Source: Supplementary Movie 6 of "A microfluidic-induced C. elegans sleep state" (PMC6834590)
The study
The authors confine day 1 adult worms in microfluidic chambers, record movement and neural activity, and test how environment, internal state and particular neurons affect switches between activity and quiescence.

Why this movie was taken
To record behaviour and neural activity together in worms that are partly immobilized but not chemically paralysed. Strain AML32 expresses the calcium sensor GCaMP6s in the nuclei of all neurons (brighter when calcium rises). Single-plane epifluorescence of the head, 40x, 5 frames per second, after 30 min of habituation to flashes of blue excitation light. Two animals follow one another (Ex Worm 1, Ex Worm 2). Top: fluorescence image. Below: behavioural activity (normalized mean displacement of ten tracked neurons), average head ganglia ΔF/F, and a heatmap of ΔF/F for ten randomly chosen neurons, not necessarily the same ones in each worm. A vertical line marks the current time. The printed "Sleep" labels mark bouts; in the study these were picked by hand from movement alone, minimum 30 s. Time bar 100 s; no clock or length scale.

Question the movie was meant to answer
How does neural activity, overall and in single neurons, relate to the animal's movement state?

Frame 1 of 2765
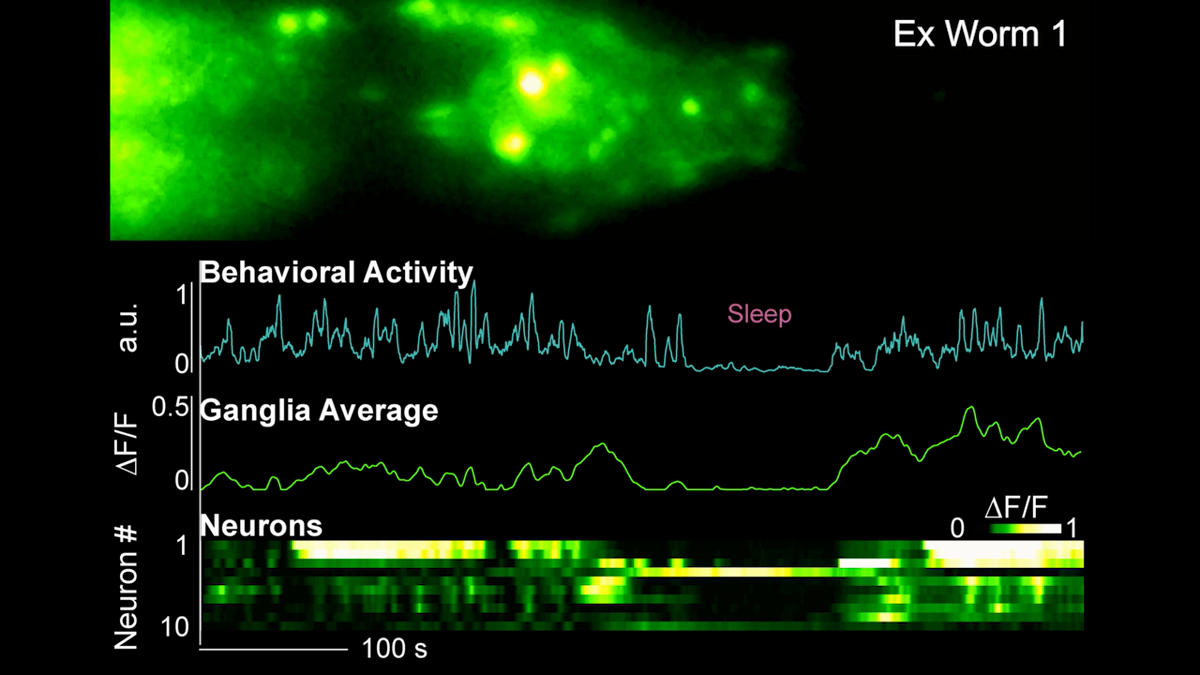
The system is the head nervous system of a young adult *C. elegans*, its nose tapering to a blunt tip. Neurons packed in ganglia around the nerve ring integrate sensory input and drive the head and body muscles. When a neuron depolarizes, calcium enters, and GCaMP6s in its nucleus brightens with some lag. The brightest nuclei lie in the main head ganglia, with a few smaller ones nearer the nose; the broad glow behind the head is probably gut autofluorescence. Nuclei differ in expression and focus, so only changes over time, ΔF/F, report activity.

Because the chamber restrains the worm without paralysing it, the recording can test whether quiescence accompanies a general fall in neural activity or silences only some cells.

At time zero the worm is between movements within an active period: displacement is low, but repeated bursts follow. The traces put the ganglia and the ten sampled neurons near baseline, yet three ganglion nuclei, two side by side and one across from them, already shine strongly. Near-zero ΔF/F may therefore depend partly on how the baseline was set, and does not prove that these cells are silent. The full traces, already drawn, show a bout of about 100 s starting some 330 s in, when the average stays near zero while one sampled neuron remains active. That pattern suggests widespread but selective quieting, though ten neurons are a small sample.

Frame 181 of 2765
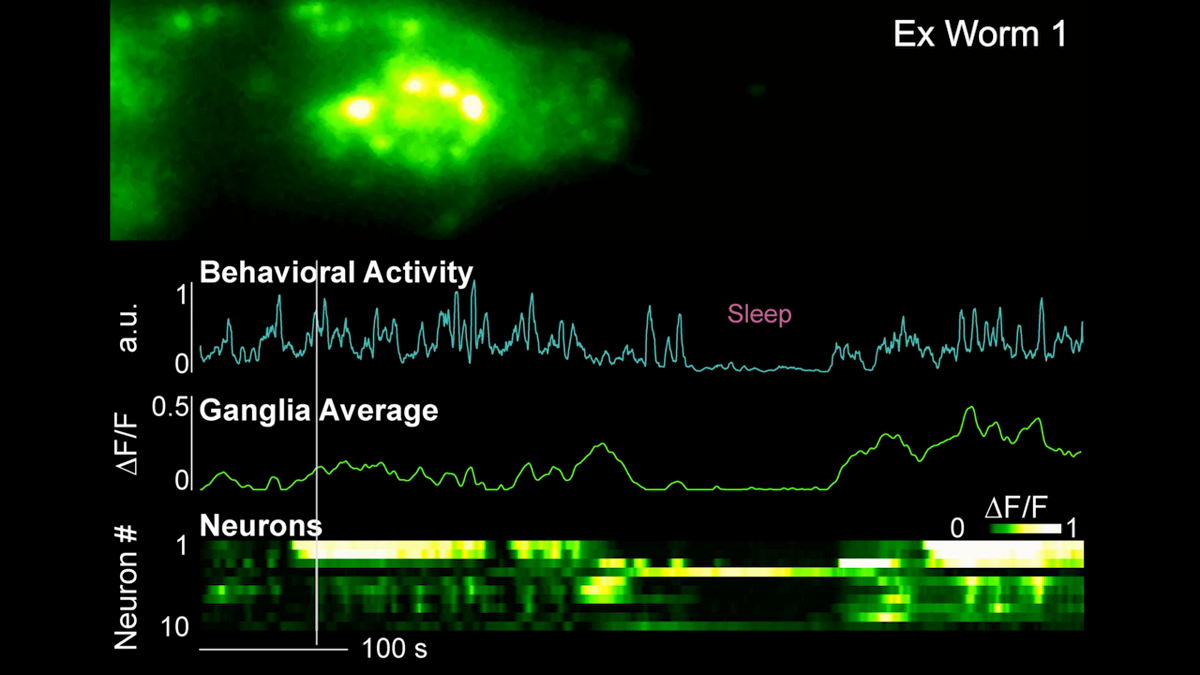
The worm stays in its active state, and its head nervous system hands activity from one set of nuclei to another, which then holds high calcium. The three nuclei that were bright at the start dim over nearly the first minute, although none of the ten sampled neurons shows it. Displacement rises in separate bursts with lulls between them; the first two bring only small, brief rises in the ganglia average, under 0.1.

From about 60 s, in a lull, a nucleus at the front of the ganglia brightens sharply and the top heatmap neuron switches on. A rear nucleus and the second heatmap neuron follow, climbing to near-maximal ΔF/F over about 15 s, and central nuclei brighten too. Most other sampled neurons flicker weakly, so the average reaches only about 0.1: a few cells are strongly active, not the whole brain.

The front nucleus brightens more than 15 s before the head pulls back toward the body during the next burst. In immobilized worms, reversal interneurons such as AVA stay active through long backward command states (PMC6624016); similar cells may be acting here, but none is identified. Head rotation through the single focal plane could also change which nuclei look bright.

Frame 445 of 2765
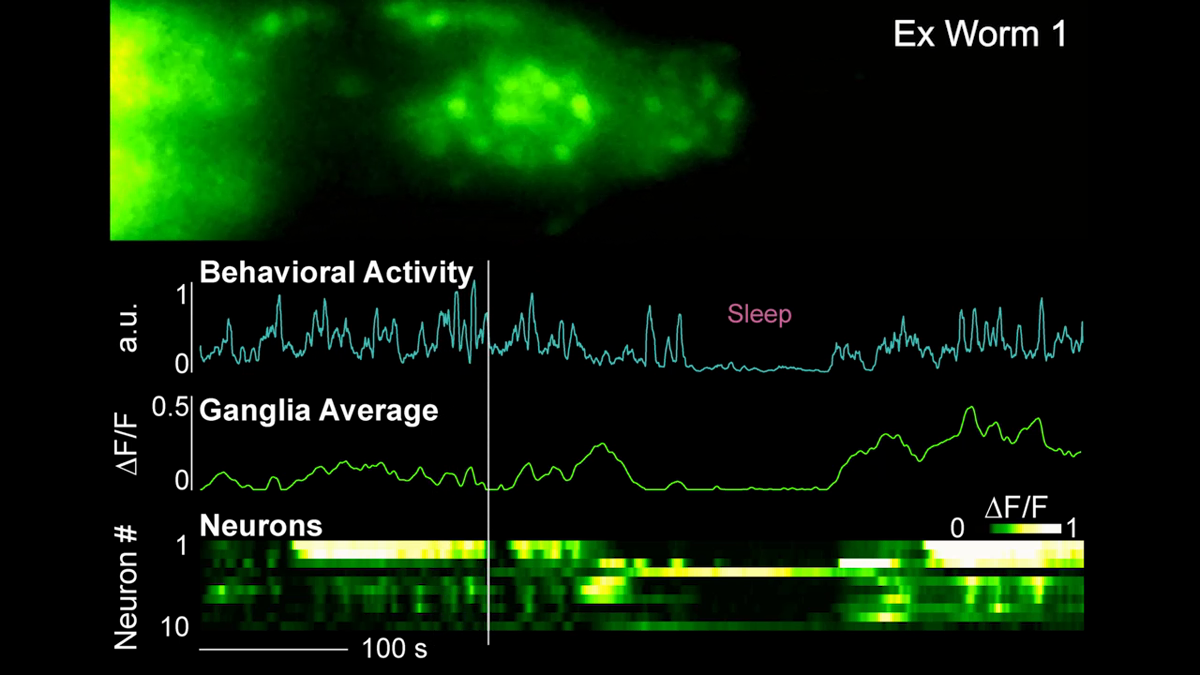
The sustained high-calcium state in a few head neurons ends, while the worm stays behaviourally awake. The top heatmap neurons hold strong ΔF/F for about two minutes, weakening from about 130 s, through both bursts and lulls, so their activity tracks a lasting state rather than each movement. At roughly 190 s, at the end of the strongest cluster of bursts, their calcium drops and the ganglia average falls to baseline. The brightest nuclei, already fading, are now much dimmer.

The head meanwhile cycles several times between deep withdrawal and partial advance, and the front and rear nuclei stay bright in both postures. The cells therefore do not switch with each change of direction. The final advance coincides with the drop and brings the gut's glow into view. That could mark exit from a backward command state, but earlier advances happened without one, so the guess about reversal neurons stays weak. Axial motion out of focus could add to the dimming.

Displacement remains near 0.3 with the average near zero and the nuclei dim, so low mean ganglion calcium alone does not define sleep.

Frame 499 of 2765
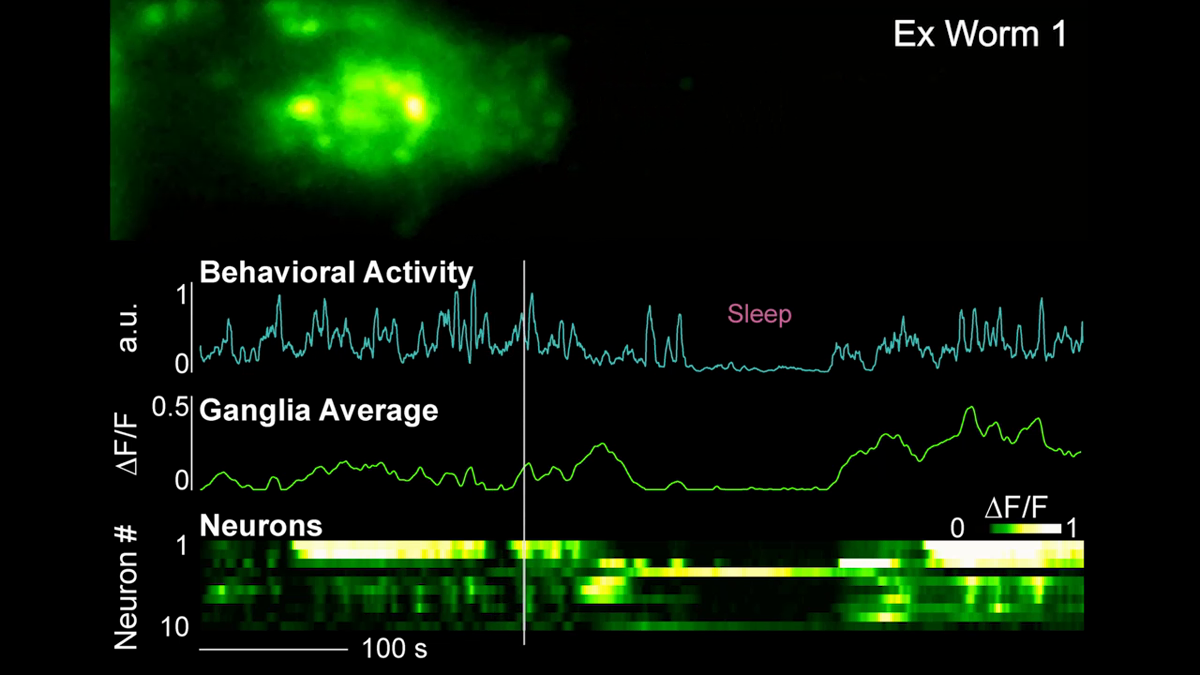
The worm re-enters the high-calcium state after only about 17 s of low activity, and this time the order of events is clear. For the first 10 s or so its head nuclei stay dim while the head edges forward. Then, at about 208–210 s, one nucleus at the front of the ganglia brightens sharply while the head is still extended. Within roughly 4 s a second nucleus at the rear of the ganglia follows and the head begins to retract. By now the head has pulled far back, both nuclei are bright, and displacement is climbing into a strong burst.

The top heatmap neuron switches on first and the second about 4 s later, so these rows may be the front and rear nuclei. The ganglia average still reaches only a little over 0.1, so recruitment is selective.

Because calcium rises before the withdrawal, head motion is unlikely to be its sole cause, and a link to the backward-command circuit gains some support. Reversal interneurons such as AVA remain plausible, but the cells are unidentified.

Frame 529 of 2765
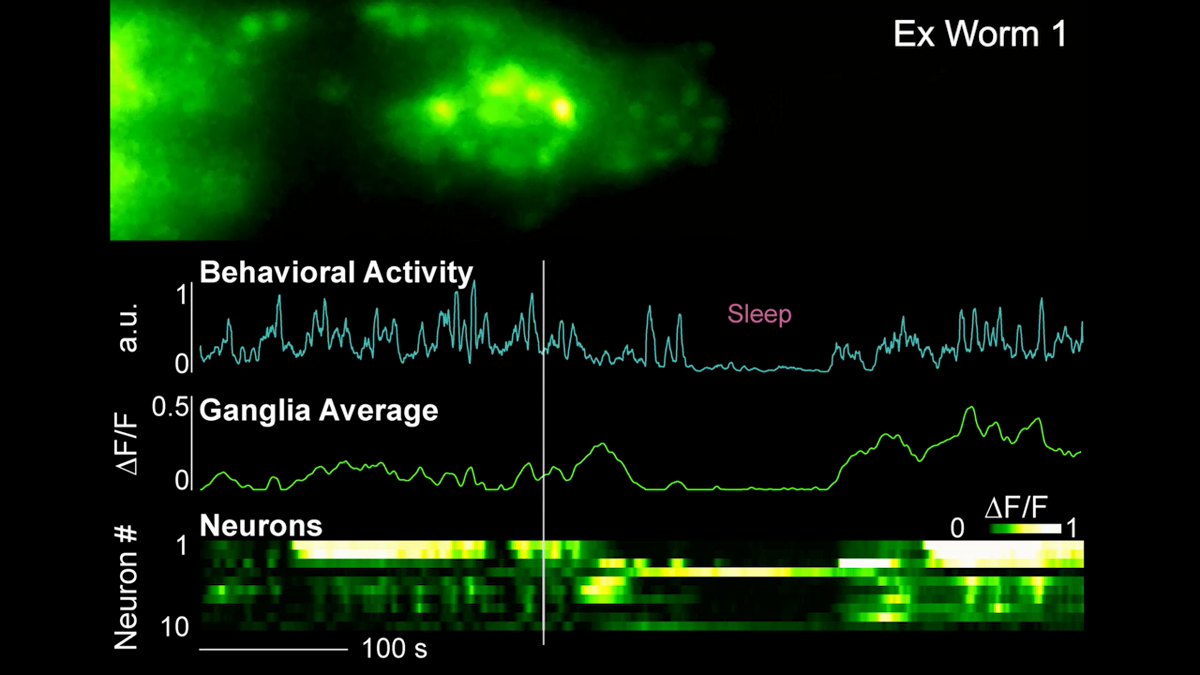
The worm reverses its head movement from withdrawal to advance within about 13 s, while the high-calcium state weakens without ending. The head pulls back slightly further, then pushes forward over about 6 s, fastest near the displacement peak, and holds extended as displacement falls. The burst that was building belongs mainly to this advance; displacement reports speed, not direction.

The rear nucleus dims as the head advances and partly brightens again at the end, while the front nucleus stays bright. The heatmap agrees: the second neuron falls almost to baseline and then recovers, while the top neuron dips only modestly. The ganglia average drops from nearly 0.15 to about 0.05 and begins to recover. Slow GCaMP6s decay could account for brief lingering brightness but not for renewed brightening, though a focus shift might.

The two cells therefore behave differently. The rear one follows withdrawal more closely, whereas the front one spans both directions, as both did in the first episode. They may encode a command state that the restrained body follows only partly, or something other than backward drive.

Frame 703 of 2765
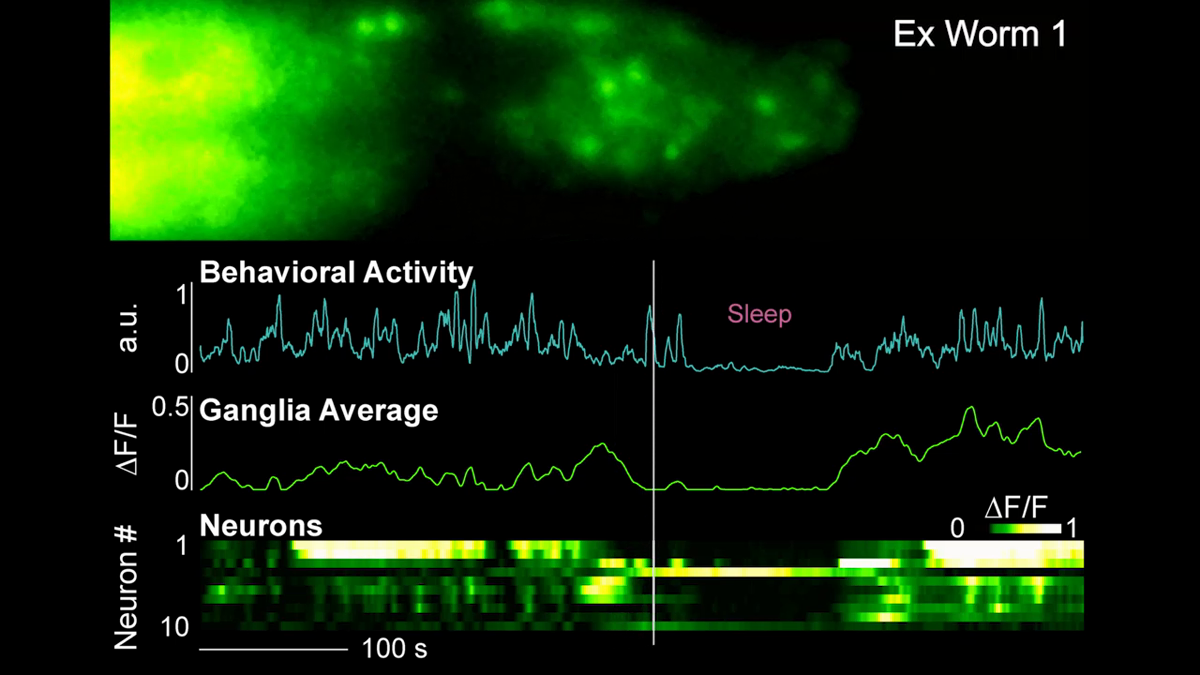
The worm's head ganglia shift activity between groups of neurons and then largely quiet while the animal is still awake. From about 255 s the top heatmap neurons fade and several others switch on, lifting the ganglia average to its highest value so far, about 0.25 at 270 s, while displacement is low. The earlier front and rear nuclei give way to two central nuclei and one across the ganglia; a central nucleus outlasts its neighbours, then dims too. Some of this handover could be head rotation through focus.

The head stays withdrawn through the peak, then advances as calcium falls, repeating the earlier pairing with different cells. The average reaches baseline just before a strong movement burst at about 302 s, so neural quieting precedes the labelled sleep by roughly 25 s.

One sampled neuron turns on during this decline and stays on through sleep. It could be sleep-promoting, like RIS in other work, but it is unidentified and its early onset does not show causation.

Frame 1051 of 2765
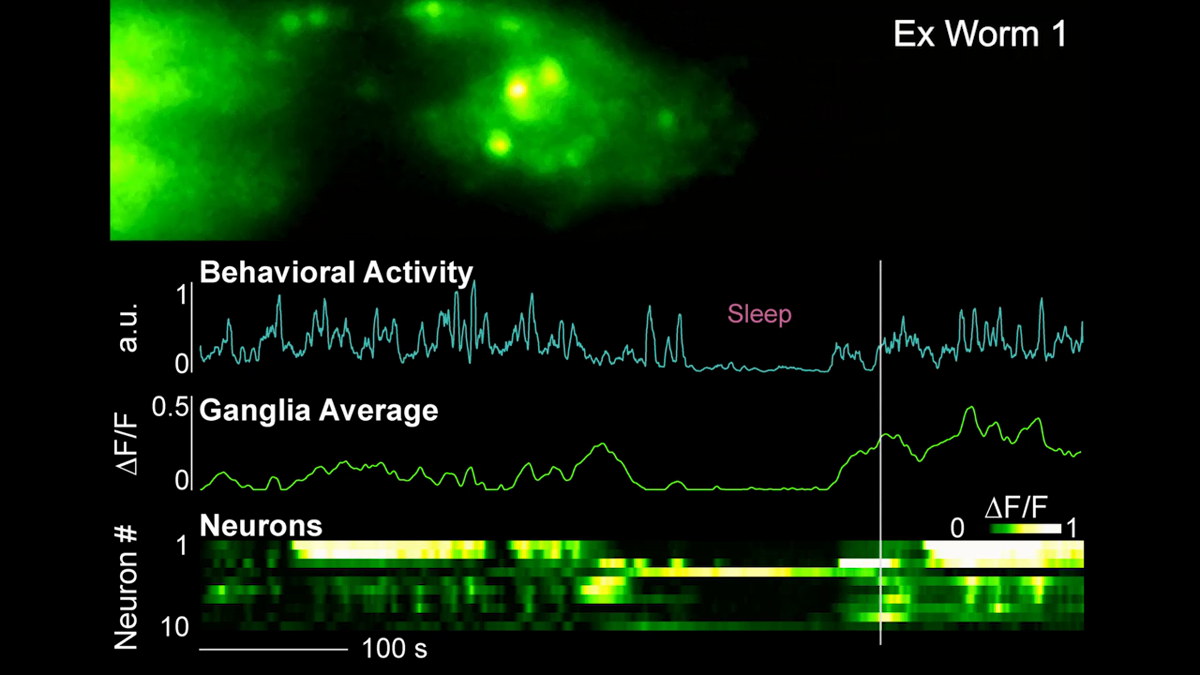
The worm falls asleep and wakes again, and its head ganglia quiet and then reactivate along with behaviour. At the last movement burst, near 325 s, one central nucleus flares and the average rises only to about 0.04. Displacement then stays near zero for about 100 s, the head holds almost still, the ganglion nuclei are dim and the average is flat. Unlike the earlier awake pauses, low calcium and immobility now persist together.

One sampled neuron is strongest about 45 s into the bout, falls to roughly half while the worm is still immobile, and stays moderately active until some 30 s after waking. A purely sleep-active cell would be expected to shut off with waking, so a sleep-promoting role like that of RIS, which depolarizes at sleep onset (PMC4805538), fits only partly. A nucleus behind the ganglia stays bright for much of the bout and may be this cell.

At about 425 s displacement and the average rise almost together, so neither clearly leads. The worm first pushes its head forward, and within about 2 s the same central nucleus that flared before sleep brightens strongly. Over the next 30 s the head withdraws, two more nuclei join in the arrangement seen at the start of the recording, and the average reaches about 0.3: staged recruitment during arousal. The trigger is not visible.

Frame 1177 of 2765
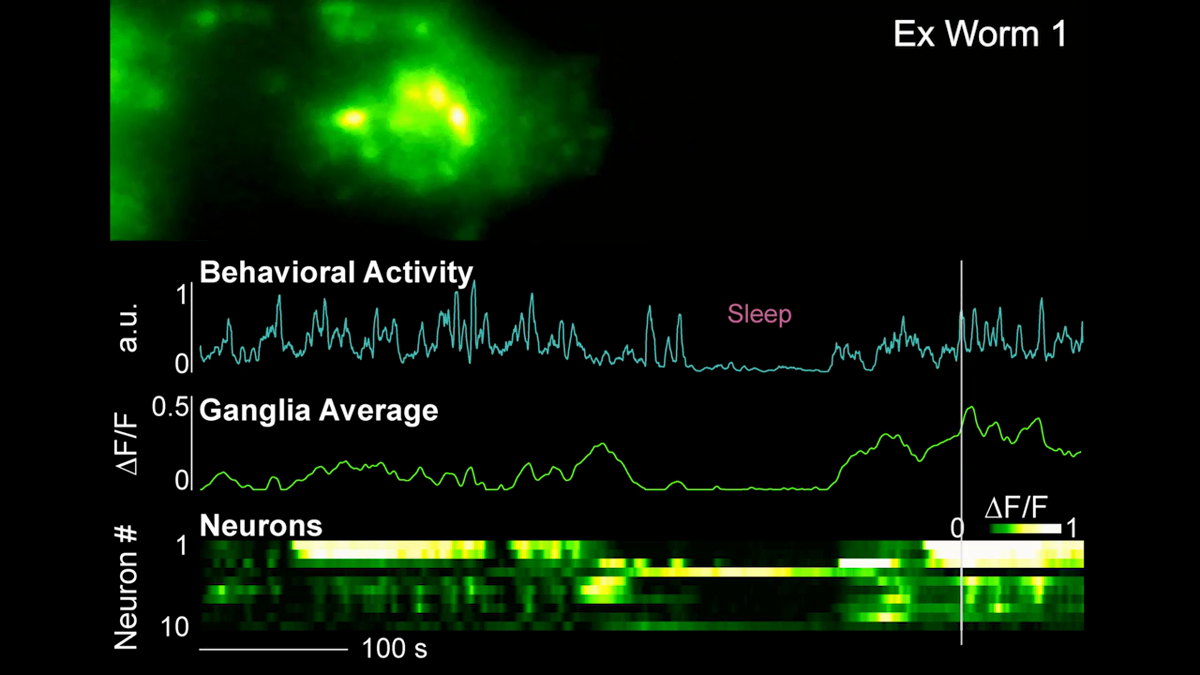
The awake worm shifts activity from the group recruited around waking back to the front-and-rear pair that dominated before sleep, then pulls its head back. Over the first 25 s or so the three bright nuclei fade and the ganglia average dips to about 0.15, although the worm keeps moving. At about 487 s a nucleus at the front of the ganglia brightens while the head is extended. The rear nucleus follows within roughly 10 s, and the top two heatmap neurons climb to saturation. The neuron that woke first, nearly silent by now, switches on again with the pair; in the first episode it had stayed low, so the same state can recruit a different set of cells.

The head retracts strongly only in the last 9 s, coinciding with a sharp displacement peak. The front-then-rear order, after fading of the same three nuclei, matches the first minute of the recording, so sleep probably did not erase this circuit sequence. Calcium leads by 15–25 s, too long for a simple movement command; it may instead set a state that makes withdrawal likely, with restraint perhaps adding delay. AVA-like reversal cells remain possible but unidentified. The average is now above 0.3, though crowding of the retracted ganglia may add some brightness.

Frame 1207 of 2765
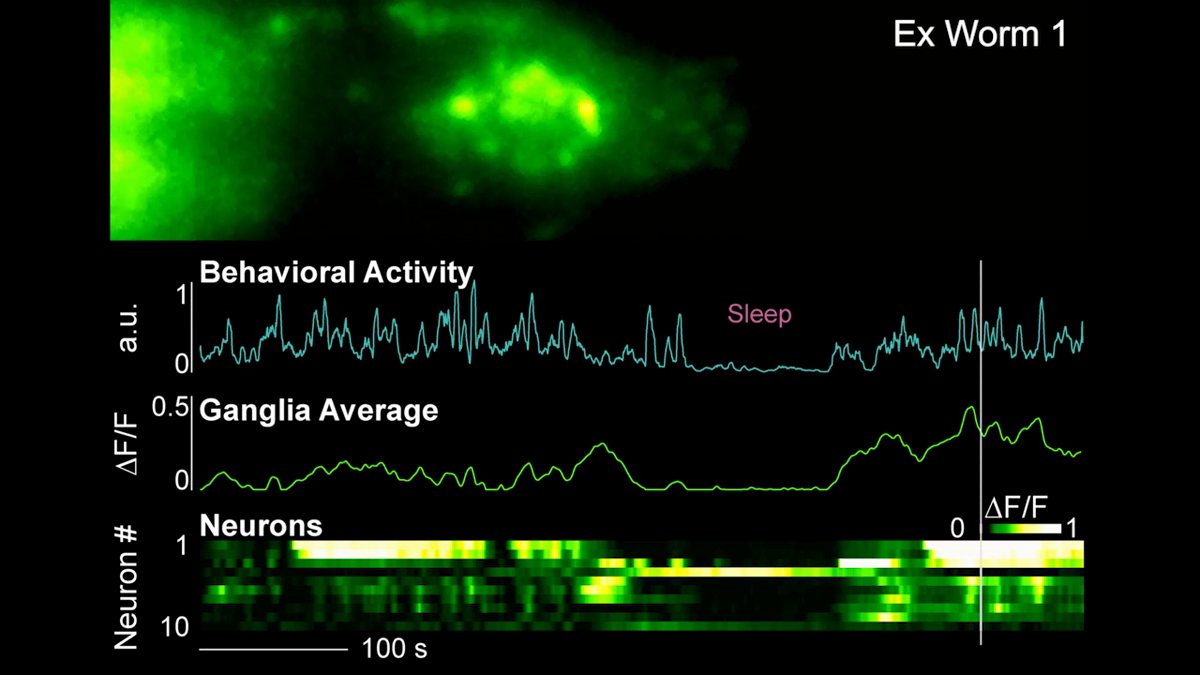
The awake worm's head ganglia briefly recruit extra neurons on top of the sustained front-and-rear pair, then drop them as the head moves forward. For about 6 s the head stays withdrawn, pulling back only slightly further, while central nuclei brighten and the ganglia average climbs to about 0.45, its highest value so far. Because the head hardly moves during this rise, crowding or a focus shift is unlikely to explain all of it.

The head then pushes forward, mostly within about 2–4 s and at a displacement peak, and slows to a more extended position. The central nuclei fade and the average falls to about 0.3, yet the front nucleus stays bright and the top heatmap neurons remain near maximum.

As in the advance near 220 s, the front cell does not switch off when direction changes, so it probably holds a longer-lasting awake state. The extra neurons include the middle heatmap rows that took over near 270 s, when the pair was silent. The two groups can therefore alternate or fire together, which argues against strict mutual exclusion. The transient group follows withdrawal more closely, possibly through motor drive or stretch feedback, although advance through the focal plane could exaggerate its dimming.

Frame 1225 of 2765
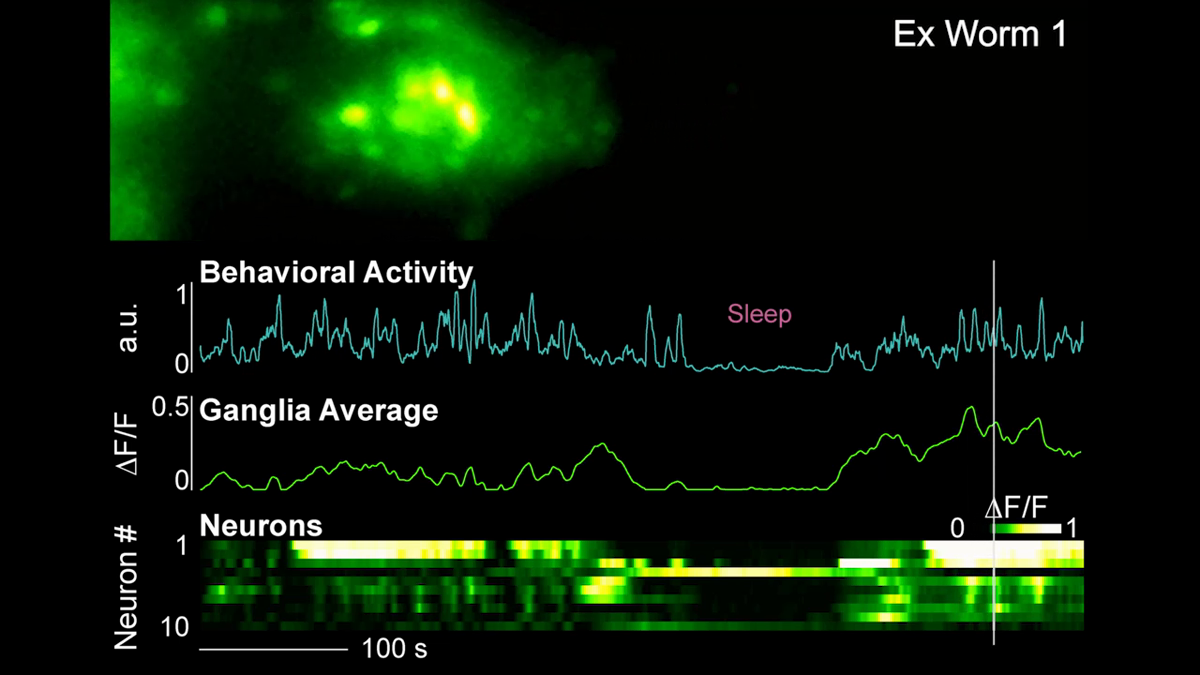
The awake worm draws its head back again, and central head neurons rejoin the sustained front-and-rear pair. Over about 9 s the head withdraws in two steps: a fast pull in the first 4 s or so, a brief hold, then a further retraction. The central nuclei barely change as the pull starts, begin to brighten as it proceeds, and are strongest at the end, when one beside the front nucleus nearly matches it. The ganglia average recovers from about 0.3 to 0.35.

This repeats the pairing of the transient group with withdrawal, while the front and rear nuclei and the top heatmap neurons stay high in both directions. Because the brightening here trails the start of movement, sensory feedback is plausible, but the lag of nuclear GCaMP6s could hide an earlier motor signal, and crowding or a focus shift may add to it. The heatmap shows a lower-row neuron rising around now, rather than mainly the middle rows seen at the previous peak, so successive withdrawals may not recruit identical cells.

